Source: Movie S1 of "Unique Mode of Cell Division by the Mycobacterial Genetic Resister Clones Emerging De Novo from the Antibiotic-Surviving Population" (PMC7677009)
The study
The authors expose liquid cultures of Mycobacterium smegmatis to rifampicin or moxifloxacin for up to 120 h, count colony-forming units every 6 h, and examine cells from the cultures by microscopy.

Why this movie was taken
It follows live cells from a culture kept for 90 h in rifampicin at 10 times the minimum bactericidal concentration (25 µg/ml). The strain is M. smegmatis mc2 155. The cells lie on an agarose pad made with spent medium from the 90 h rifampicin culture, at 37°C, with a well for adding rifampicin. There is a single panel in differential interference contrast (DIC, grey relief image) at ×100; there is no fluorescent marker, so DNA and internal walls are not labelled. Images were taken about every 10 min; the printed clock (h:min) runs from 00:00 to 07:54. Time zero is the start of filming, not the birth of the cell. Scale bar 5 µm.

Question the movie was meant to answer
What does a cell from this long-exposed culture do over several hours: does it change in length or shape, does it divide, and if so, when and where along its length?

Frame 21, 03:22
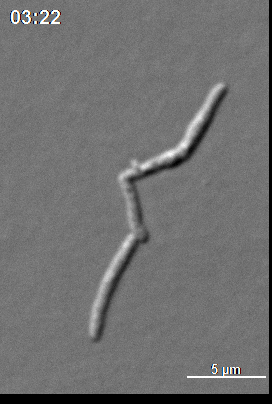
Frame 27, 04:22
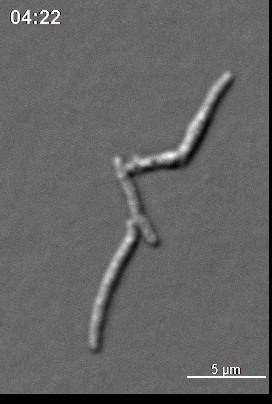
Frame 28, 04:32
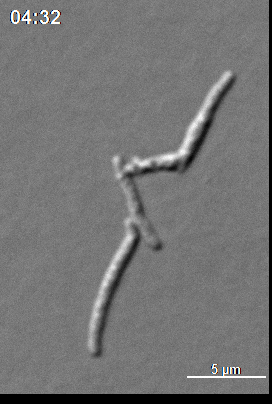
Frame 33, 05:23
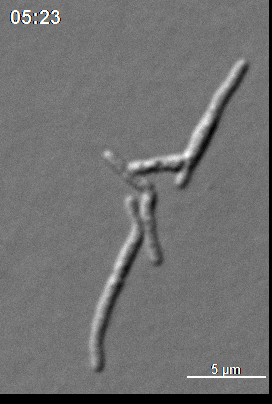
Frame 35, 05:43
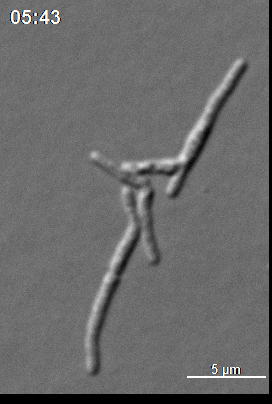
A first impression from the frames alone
One inner compartment stalls after separation and becomes beaded, apparently first in the half carrying the flank body. Frames: this cell is smooth at 02:51-03:01, shows discrete pits or granules beside the flank body by 03:22-03:42, and stays lumpy to 07:54. Its orientation changes little while the pits appear, so DIC shear alone is a weak explanation. It stays near 4 µm while its relatives grow and divide, yet does not lyse. The middle cell, also bounded by two new poles, grows well. Inference: unequal inheritance of a chromosome, of damage, or of aggregated or storage material could leave one compartment non-growing; the filament may shed damage into it. This is a single case.

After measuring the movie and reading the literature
A stalled inner cell turns lumpy after separation
When one drug-exposed mycobacterial filament broke into four cells, one of its two inner cells stopped growing and within an hour developed a pale pit between denser lumps, while the other cells grew; the authors report the stopped growth, and I found no mention of the pit in what I read.

No stain or viability marker exists in this film, so cause is untested; the claims below rest on one cell.

The filament breaks into a lower cell, a middle cell, a cell carrying a small flank body, and an upper end cell. The flank-body cell, 1 of 4 and 1 of 2 inner cells, does not grow: 4.06 µm at frame 18 and 3.94 µm at frame 41, while between frames 18 and 30 the middle cell doubles and the end cell lengthens by half.

Its interior also changes. Two pale pits appear about 1.2 µm apart. One adjoins the flank body and may partly be that body's relief. The other is clear of it and deepens from about -17 to -44 grey levels between frames 19 and 24, then stays in place. The cell turns only about 5° meanwhile, and three Movie S3 stretches at similar angles are smooth, so shear is a weak explanation of onset. Against this, growing relatives also gain texture: the middle cell's normalised value rises from 0.06 to 0.11, and one growing relative nearly matches the stalled cell in raw texture. Only the localised pit, not general lumpiness, sets the cell apart, and I did not run the pit measure on siblings. From about frame 33 neighbours overlap it, so late beading is partly optical.

Inheritance of granules or damage is not shown. Approximate inversion gives pale gaps between denser blocks, unlike refractile grains. Compact nucleoids or vacuole-like spaces in an arrested or dying cell fit somewhat better, and the cultures contain cells with several compact nucleoids, but this is inference.

No other movie gives a clean repeat (0 of 2). In S2 an innermost cell is lumpy and fails to lengthen for six hours, but it lies along the shear and its poles become covered. The first inner cell of S2 and the middle cell of S1 grew, so inner cells are not regularly sacrificed. S3 inner cells look smooth.

The source paper reports and plots the stall: the 4.16-µm cell 'did not grow or divide'. I found no description of the pits there. Arrest of one daughter beside a growing sister in rifampicin is known in M. smegmatis (PMC6181997). What is left is a small single-cell addition: a pale pit forming within 20-60 minutes of separation. A DNA stain with a viability dye on many dividing filaments, and the authors' unopened second film (MF1), would test it.

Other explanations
1. Optical effect (DIC shear, body relief, overlap), about 20%. For: relatives also look granular, especially along the shear (0.12-0.19); one growing relative at 37° matched its raw texture (12.3); lumpiness rises again on overlap; the left pit adjoins the body. Against: right pit forms before overlap, away from the body, with about 5° rotation; S3 cells at similar angles are smooth.
2. Dying cell with retracting or leaking cytoplasm, about 15%; overlaps with the best reading. For: pale gaps, no growth. Against: contrast stays high, no lysis to 07:54.
3. Unequal inheritance of aggregates, storage material, damage or chromosomes, with damage shedding (first reader), about 10%. For: one stalled cell among growing ones. Against: smooth at separation; pits look low- rather than high-density. No test possible without a reporter. Anucleate portions are reported at polar septa, but this cell is internal and 4 µm long.
4. Abortive division site at the right pit, about 5%. For: fixed position, block on each side. Against: no bend or separation by 07:54.
Cause of arrest by crowding is untested. A handicap of two new poles is opposed by the middle cell of S1 and the first inner cell of S2, which have two new poles and grew.

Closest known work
PMC7677009 (source, opened): same cell, same lack of growth, already plotted. Left over: the internal pit and its timing.
PMC6181997 (nearest other paper, opened at passages): M. smegmatis in rifampicin; Type IV divisions give one growing and one arrested daughter; size or RpoB segregation did not explain it; dimming with apparent nucleoid contraction in cells judged dying. Differs: fluorescent reporter, earlier exposure, no DIC pits described in the passages read.
Abstracts only: PMC5081680 (starved M. smegmatis compacts chromosomes and becomes septated and multi-nucleoid), PMC11205073 (nucleoids less refractive, E. coli), PMC12802146 (aggregates and growth decline in E. coli).
New after these: one cell in which a fixed pale pit appears within 20-60 min of separation in an arrested inner cell.

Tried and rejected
Right pit as flank-body relief: rejected (1.2 µm away); not excluded for the left pit before frame 33. Pit onset as shear alone: made unlikely, not excluded. Stall as tracing failure: rejected, same tracing shows growth in relatives, and Fig. 5B agrees. Whole-cell texture as a specific mark of the stalled cell: not upheld, since growing relatives overlap in value. Continuous beading to 07:54: weakened by overlap from frame 33. S2 texture values with misplaced lines or defocus were discarded (frame 32 inner, contrast 9.7; frame 48 right, 0.34). S3 inner frame 32 gave normalised 0.08 against 0.04-0.05 earlier; raw 7.35. S2 contains repeated frames, so I used the printed clock. Searches for aggregate inheritance in mycobacteria gave no direct match.

